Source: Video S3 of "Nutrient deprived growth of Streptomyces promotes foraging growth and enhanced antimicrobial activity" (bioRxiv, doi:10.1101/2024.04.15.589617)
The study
The authors grow the filamentous soil bacterium Streptomyces coelicolor on media with few easily used nutrients and compare its colonies with those on richer media. They call the growth on nutrient-depleted agar "foraging". Their foraging agar medium (FAM) contains mineral salts, with agar as the only carbon source.

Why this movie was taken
It is one of a set of colony time-lapses; here glucose is added to a foraging colony. One colony is seen on a Petri dish at 30°C, in ordinary light with no fluorescent marker; colours are those of the colony and plate. A clear rectangular block lies left of the colony, with partly cut-off handwriting above it that seems to read "glucose"; it is probably the glucose source, but the paper does not say so. No strain or mutation is stated for this movie. The camera took one frame per hour, with the lamp on only during capture; the movie has fewer frames than that. The printed clock is in days (0 to 13 d). A handwritten scale at the bottom is marked in cm. Lids were treated to reduce condensation droplets.

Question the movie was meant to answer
Does the colony's growth or appearance change after glucose is added, and if so how, where and when?

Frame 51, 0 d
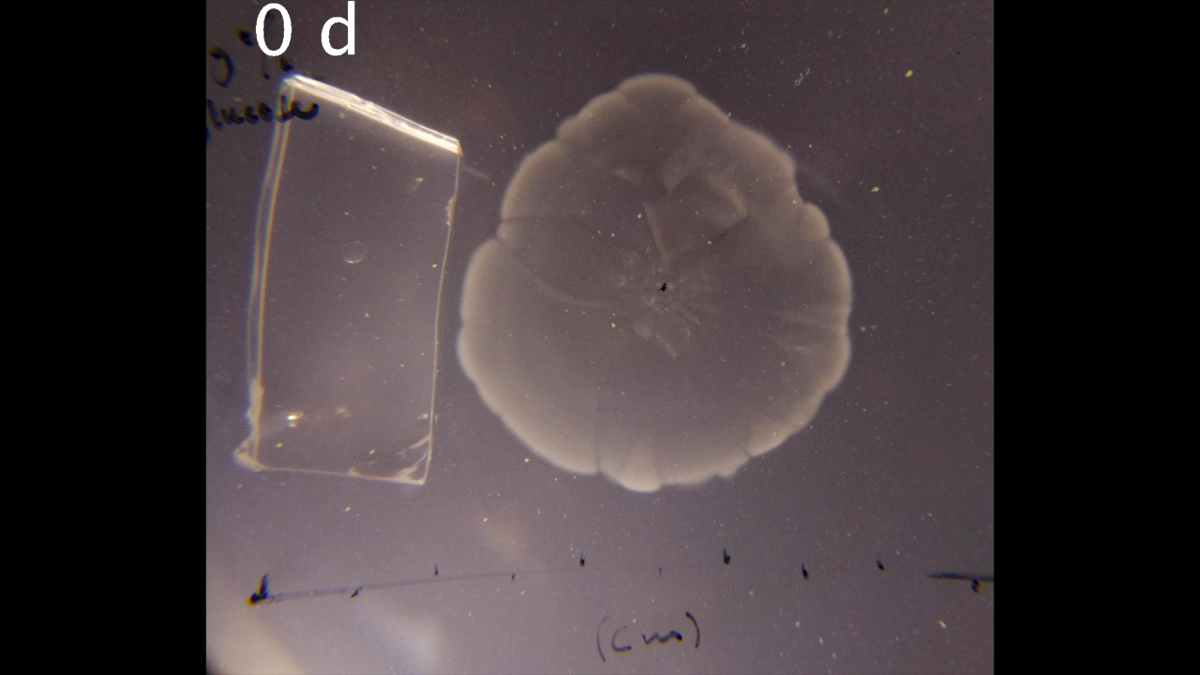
Streptomyces coelicolor grows as branching hyphae that extend at their tips, so a colony widens mainly at its margin. Here its only carbon source is the agar itself. From other work, the species secretes agarases that cut this polymer into sugars it can take up, and glucose represses agarase genes. On richer media, dense mycelium raises aerial hyphae, forms spores and often makes coloured antibiotics such as the blue actinorhodin.

The experiment probably places a local sugar source, the clear block, close to one flank. Glucose diffusing from it should reach that flank first, leaving the far side as an internal comparison. It could thicken the mycelium, change the rate of spreading, or trigger pigment and aerial growth.

At 0 d the colony is already established, several times wider than its distance to the block. Its interior is thin and translucent, with a paler continuous rim where mycelium is probably denser or younger. Clefts divide the margin into lobes, and faint radial sectors run inward, suggesting that neighbouring hyphal fronts have advanced at different rates. I see no coloured pigment or obvious white aerial coat, and the rim facing the block resembles the rest: a spreading vegetative colony with no visible glucose response yet.

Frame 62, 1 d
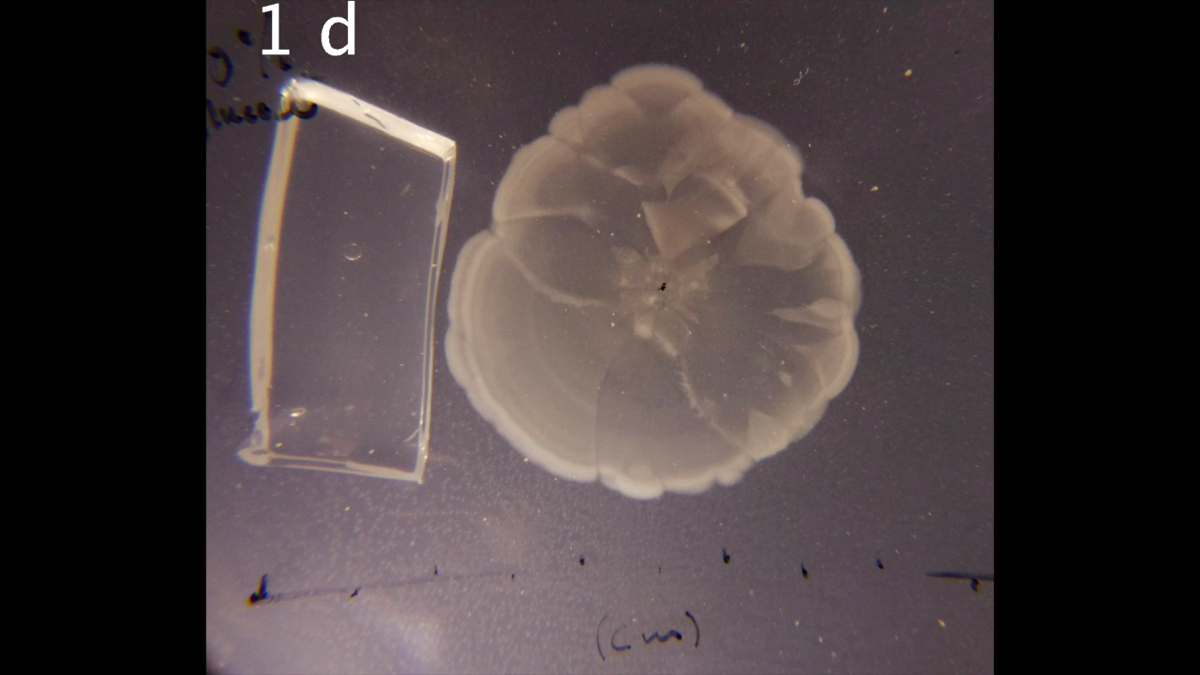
The colony is now building mass inside territory it had already colonised, more than it is gaining ground. Its margin advances only slightly and by a similar amount all round, so the flank facing the block has no clear lead in spreading. A dense double rim is clearest on that flank, its inner line near the 0 d margin, with small new lobes outside it and a turbid zone with faint concentric arcs behind. The inner line probably marks where the edge stood when conditions changed.

Thickening itself is not stronger near the block. Opacity rises about equally on the near, far, upper and lower flanks, and seams between lobes, the central rosette and several far-side sectors turn denser while neighbouring sectors stay translucent. Such sharp borders point to inherited differences between hyphal lineages, not a smooth sugar gradient alone. Glucose would probably need days to diffuse right across, so this early, colony-wide response could reflect internal transport of sugar, a change in plate conditions when the block was added, or ordinary maturation. I see no clear blue pigment or aerial coat.

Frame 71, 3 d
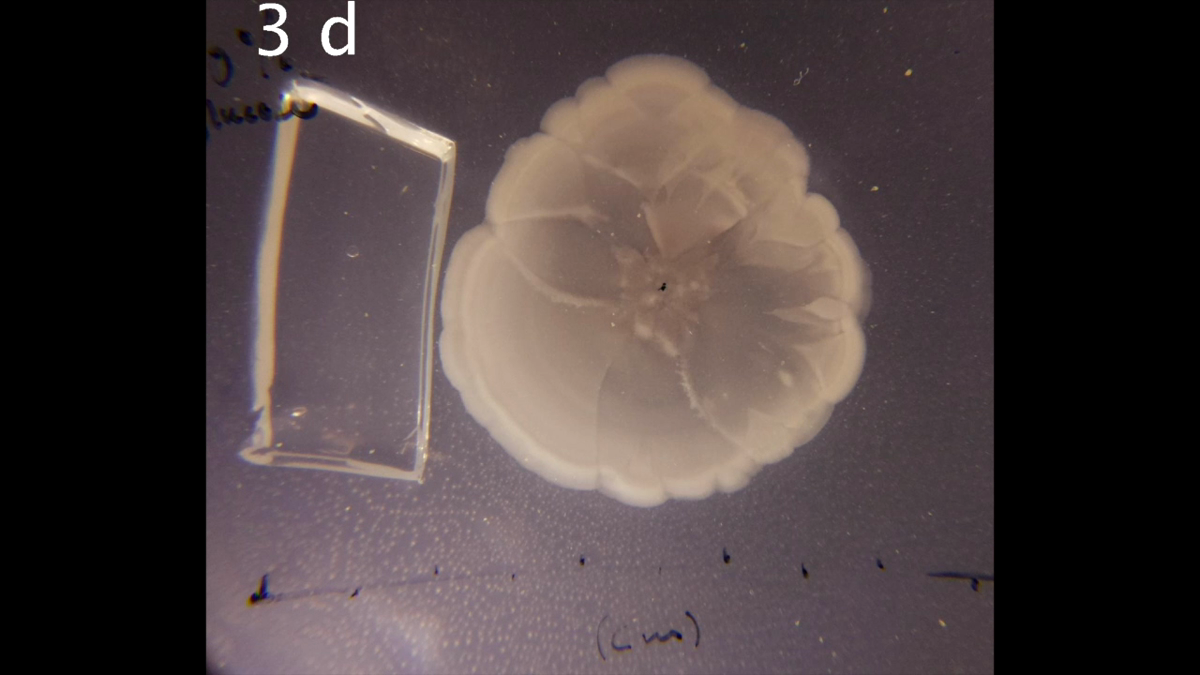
The colony is still putting most of its growth into thickening mycelium it already has. Opacity rises gradually and by much the same amount on every flank while the agar outside stays dark, so lid haze is an unlikely cause. The large lobe facing the block fills in most evenly, its concentric arcs fading, while sectors below and beyond the centre remain more translucent because they began thinner. Equal thickening on the far side means that distance from the block does not control it yet; glucose may be shared through the mycelium, or the cause may not be glucose.

Sector borders persist but soften as thin sectors catch up, so the lineages probably differ in how fast they thicken more than in whether they can.

The margin creeps outward all round, no faster toward the block, so I see no directed spreading.

At about 3 d the central rosette, the oldest mycelium, begins to darken with a faint reddish-brown tint. It may be early pigment, perhaps a red prodiginine or actinorhodin in its acidic, red form, or mycelium losing opacity as it ages; it is too weak to identify. No white aerial coat is evident.

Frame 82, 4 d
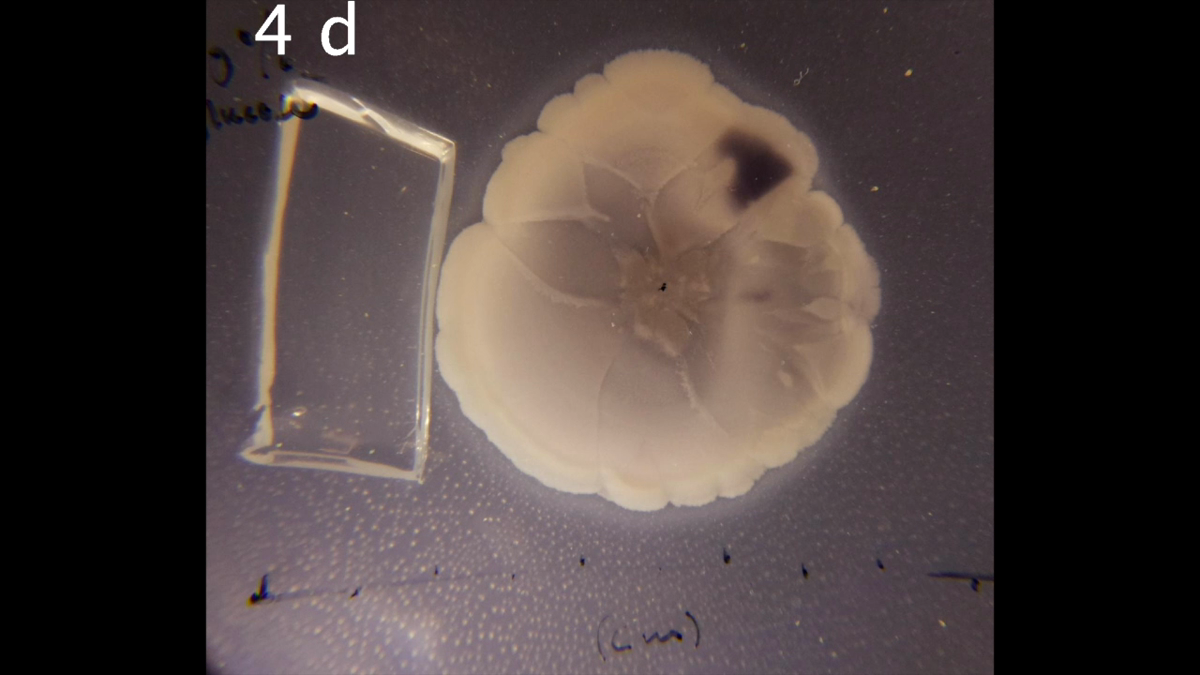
The colony has switched on pigment production in one patch of mycelium, on the side away from the block, while far-side mycelium starts to lose its opacity. A faint stain appears just behind the upper far-side margin, darkens to blue-violet in well under a day and enlarges. Its colour suggests actinorhodin in its neutral or alkaline form. Such a quick rise fits a cooperative gene switch: in other work, the activator ActII-ORF4 turns on the actinorhodin cluster, and pathway intermediates promote export.

The stain has a straight edge along a seam already visible at 0 d and leaves the young rim pale, so lineage, density and age probably set who switches first. A smaller, fainter streak appears later in another far-side sector. The flank nearest the block stays unpigmented; higher glucose may repress the pathway there, but one patch cannot prove it.

A pale crest starts near the far margin and travels inward toward the centre, far faster than the margin grows, leaving clearer mycelium behind it. It stays inside the colony while the agar keeps its brightness, so it is not haze. It could be a front of pH, nutrient exhaustion or hyphal breakdown.

The margin still spreads slightly, a little less toward the block than away from it.

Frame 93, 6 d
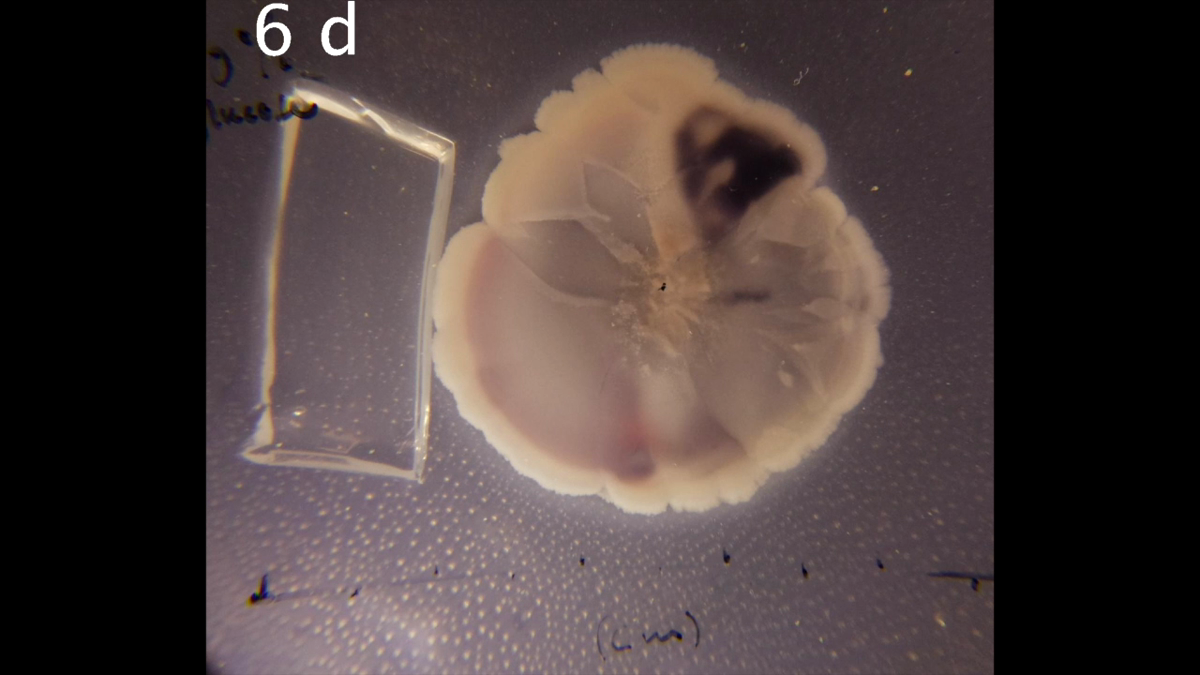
The colony is now making pigment on both sides, but of different hues. The far-side blue-violet patch spreads inward toward the centre and its block-facing edge, still stopping at the straight seam beside the translucent sectors. That seam supports lineage control on that side, and a pale pocket inside the patch shows that not all its mycelium switches together.

The pale crest that left the far margin keeps moving inward and slows near the middle of the colony. Mycelium behind it stays clearer, so the change lasts, and in the patch pigment follows closely behind the crest.

Red colour first appears in the lower sectors, then as a crescent behind the pale rim facing the block, so glucose delays pigment there at most. The red could be prodiginines, made inside hyphae from a separate gene cluster, or actinorhodin turned red by acid; in other work, this species releases organic acids from glucose (PMC4848846). Colour alone cannot decide.

The central rosette becomes browner and rougher, with pale flecks that may be early aerial growth. Spreading is now lopsided: the flank facing the block advances only about a third as far as the far side, and its part nearest the block's upper end has almost stopped.

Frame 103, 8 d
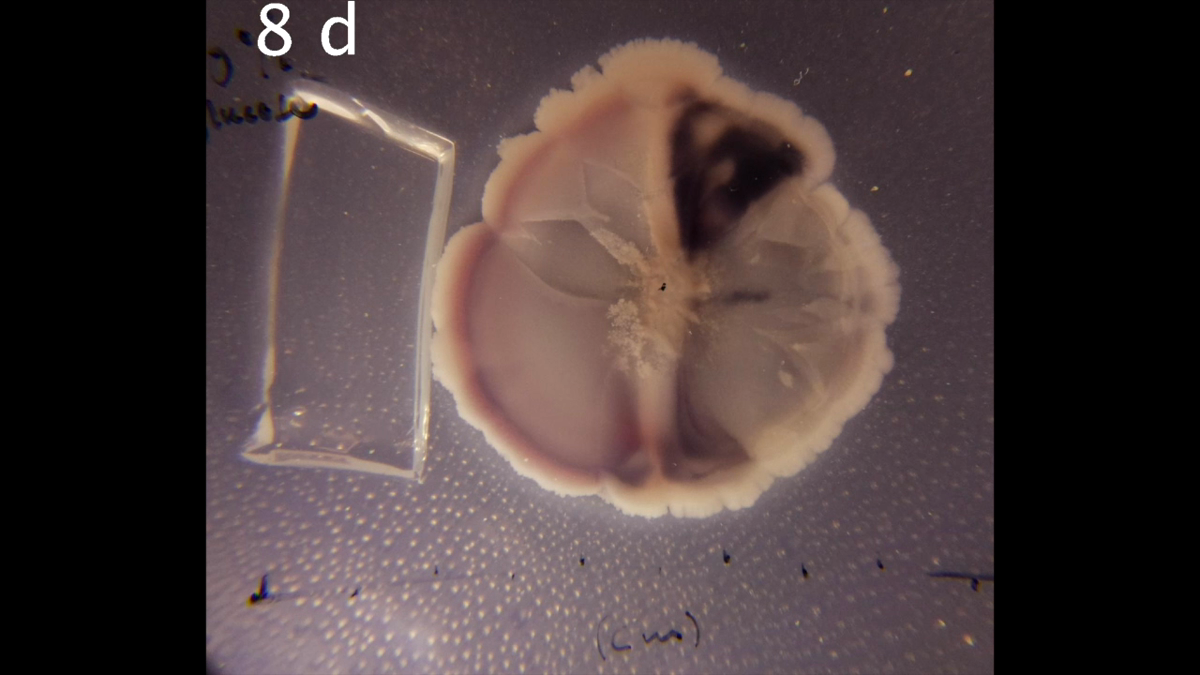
The colony is now making pigment along most of its block-facing side, in a band set back from the growing edge. The red crescent deepens over the whole interval and a matching arc appears in the upper neighbouring lobe, while the rim outside stays pale. Pigment therefore crosses lobe boundaries here, which suggests a shared cue, probably glucose-fed dense mycelium slowing its growth as it ages behind the tips. The crescent turns purplish on its inner side, which could be actinorhodin shifting colour with pH or two pigments overlapping.

The far-side crest has come almost to rest, leaving a pale spoke through the centre between red mycelium toward the block and violet mycelium away from it. The violet edges of the upper and lower sectors line up along this spoke, roughly parallel to the block, and match no seam seen at 0 d. Position in a gradient, perhaps of pH or glucose, probably sets that edge, whereas lineage seams still mark the border with the far-side sectors, which stay clear and largely unpigmented.

The pale flecks beside the rosette grow into a granular patch, with a strip along a nearby seam, probably aerial hyphae on old mycelium, although spores cannot be resolved. The whole block-facing margin has practically stopped, including lobes not touching the block, while the far margin advances steadily.

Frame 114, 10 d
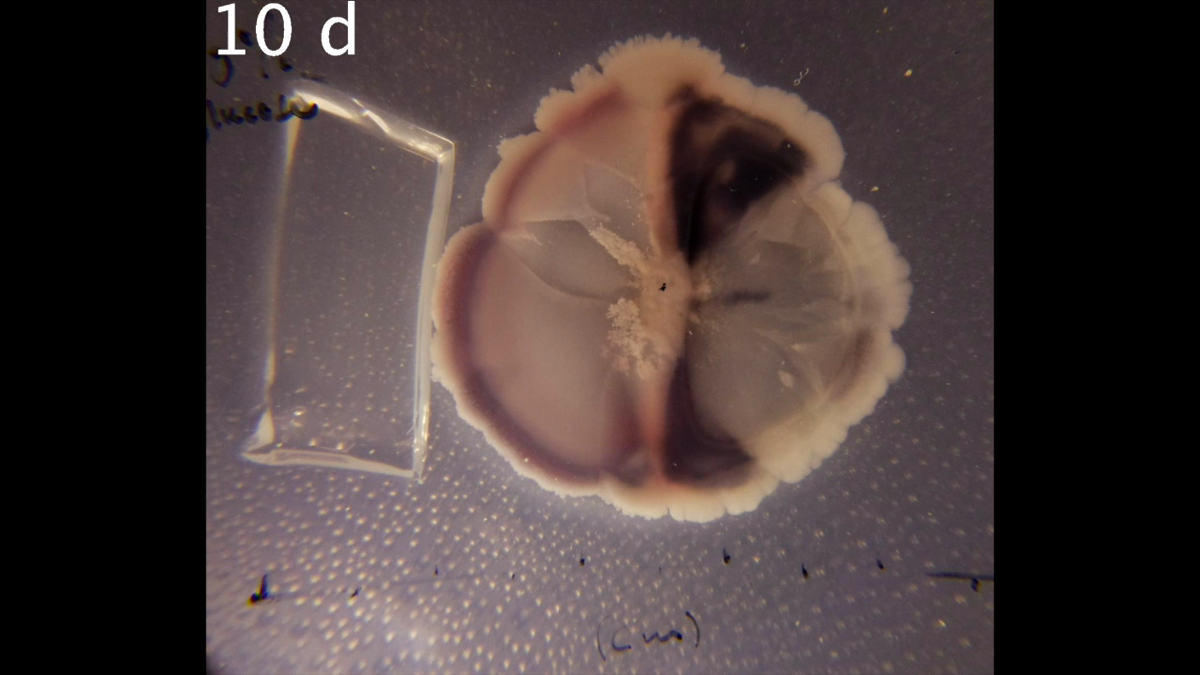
The colony now divides its effort more clearly: the far side keeps foraging outward at roughly 0.4 mm per day, while the block-facing flank has stopped spreading and makes pigment. The stall now reaches the upper and lower margins as well, so a physical barrier cannot explain it. Glucose-fed hyphae may be branching more and extending less, or their dense growth may have depleted another nutrient or acidified the agar.

The red crescent darkens to violet and broadens into the pale rim. Prodiginine alone would not turn violet, so this favours actinorhodin, either shifting colour as pH rises, perhaps as excreted acids are taken up again, or accumulating over a red pigment.

The lower blue-violet sector deepens and creeps into the pale spoke, which narrows and begins to redden along parts of its length by the end of the interval. The pocket in the upper patch partly fills, so its mycelium switches on late rather than never. A faint reddish-violet arc also appears behind the lower far-side margin, so pigment is not confined to mycelium near the block. The granular patch hardly changes.

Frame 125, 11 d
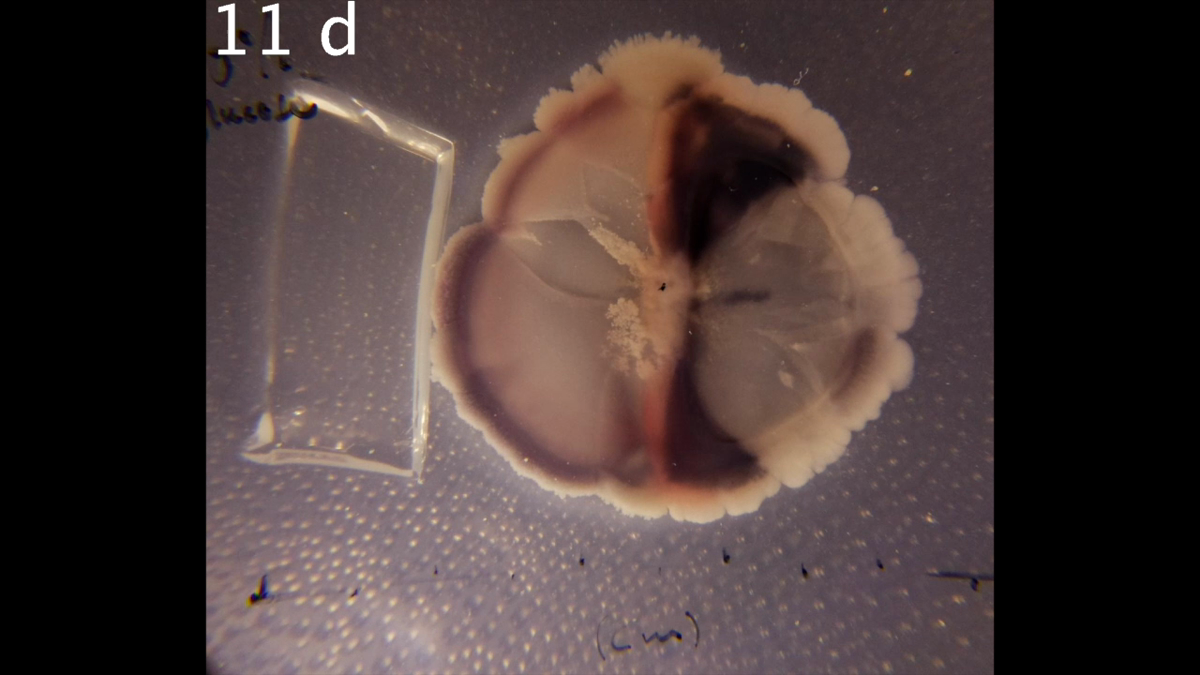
The spoke through the centre is filling with pigment, with a red rather than blue-violet hue. Its lower stretch and the adjoining rim redden steadily, and a red-brown fringe strengthens along the block-facing edge of the upper violet patch. This last pale zone, between the two pigmented halves, therefore pigments late rather than never. Actinorhodin may be leaking from its neighbours into more acidic mycelium, or the spoke may be making its own red pigment, perhaps prodiginine; colour cannot separate these.

The violet sectors darken and the pale pocket in the upper one nearly disappears. On the far side, the faint arc becomes a distinct violet band, ending abruptly at a lobe seam, while the margin outside it still advances. This weakens my link between pigment and stalled spreading: older hyphae can make pigment while tips ahead keep foraging.

The block-facing flank stays put and its crescent changes little. The stall has also moved further round, so upper and lower margins are now still or nearly so and the flanks beyond them slow, while the far end keeps its pace. A stop that moves away from the block fits a diffusing cause, such as glucose, an acid made from it or a depleted nutrient. The granular patch is essentially unchanged.

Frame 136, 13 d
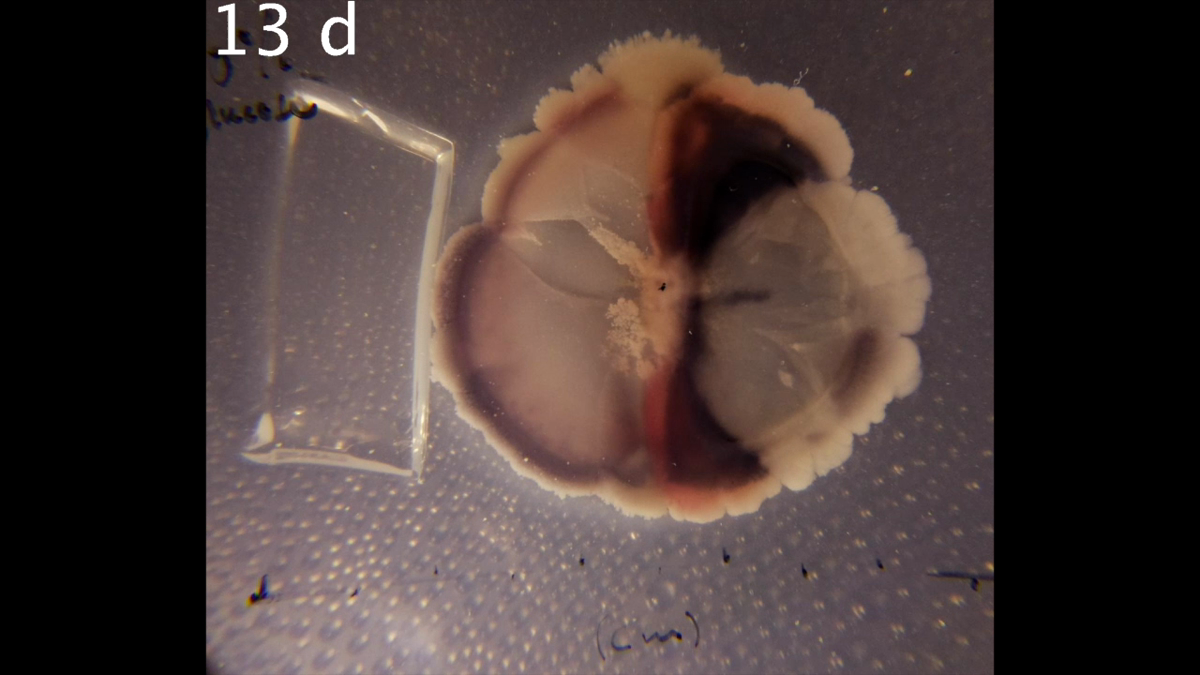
The colony's oldest pigment sectors are now turning redder, while hyphae at the end farthest from the block keep foraging. The red-brown fringe of the upper violet patch spreads gradually into its outer part, and the pale rim beyond it warms in hue; the part nearer the translucent sectors stays almost black. The lower spoke becomes a stronger red and its violet neighbour turns maroon. The reddening thus moves from the block-facing edge of the violet mycelium away from the block. That could mean that local acidification shifts actinorhodin to its red form, or that prodiginine accumulates over it. It also shows that hue is not a fixed lineage trait.

On the far side, the violet band broadens slightly outward as tips ahead advance, consistent with pigment production following ageing mycelium. Only this far arc still advances at its old rate; the margins on either side of it slow or stop. The block-facing margin and crescent barely change, and the granular patch shows no clear spread.

By the end, the flank near the probable glucose source is denser and less expansive than the far side. That fits a local glucose effect, but lineage differences and the lack of an untreated colony in this movie leave cause unproven.

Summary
*Streptomyces coelicolor* spreads by hyphal tip extension and thickens by branching behind the tips. At 0 d the colony is about 2.6 cm wide, thin and translucent with a pale rim. Over 0–3 d its margin creeps outward and its mycelium thickens about equally on all flanks. From about 3 d a pale crest travels inward from the far margin, leaving clearer mycelium behind, and comes to rest near the centre by about 8 d as a pale spoke. A far-side sector turns blue-violet around 4 d, probably with actinorhodin. By 6 d a red crescent lies behind the block-facing rim; by 10 d it is violet and broader. Granular growth, probably aerial hyphae, covers part of the oldest mycelium by 8 d, then hardly changes.

Spreading becomes lopsided after 4 d. The block-facing margin stops by about 5–7 d, upper and lower margins by about 8–10 d, and the shoulders of the far side by about 11–12 d, while the far end advances at roughly 0.4 mm per day to 13 d. From 10 d the spoke and then the violet mycelium beside it turn red, and a violet band forms behind the advancing far margin.

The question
Yes, the colony changes after the block is present, but only some changes are local. Thickening at 1–3 d is equal all round. The best local sign is the stop in spreading, which starts next to the block and moves away from it. Hue is also ordered by position: red toward the block and violet beyond the spoke at 8 d.

Two companion movies help. A colony on foraging agar alone (Video S2) spreads steadily to 52 d without such pigment or stall. One beside a tryptone block (Video S4) thickens and pigments, first on the block-facing side, yet all its flanks keep spreading. Richer food therefore does not always stop the margin, which fits a glucose-specific effect. Each condition shows a single colony, the glucose source is inferred, and this movie has no earlier foraging phase, so cause is supported but not proven.

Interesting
1. A clearing front crosses the far side at several times the margin's speed (3–6 d) and stops in a line roughly parallel to the block, across sectors. It is confined to the colony, so haze is excluded; pH, nutrient exhaustion or hyphal breakdown could cause it. Far-side violet borders instead follow old seams, so lineage matters there; in other work, colonies produce variants with large genomic deletions (PMC9046218). Sure of the front, unsure of its nature. Test: stain for live and dead hyphae across the front, map pH, and replate and sequence sectors.

2. Pigment changes hue in both directions: the near crescent goes from red to violet (6–10 d), while violet sectors redden from their block-facing edges (11–13 d). This could be local pH acting on actinorhodin, or added prodiginine. The shift is clear; its chemistry is not. Test: map pH with microelectrodes, extract pigments from each sector, and repeat with mutants lacking either pathway.

3. The stop in spreading travels round the margin away from the block (5–12 d). Glucose represses agarase genes in this species (PMC4848846), so arriving sugar could weaken foraging on agar; acid or a depleted nutrient could act too. Moderate confidence in a diffusing cause, low in which. Test: measure glucose, pH and agarase over time, comparing glucose, non-metabolised sugar and plain agar blocks at several distances, with and without buffer.

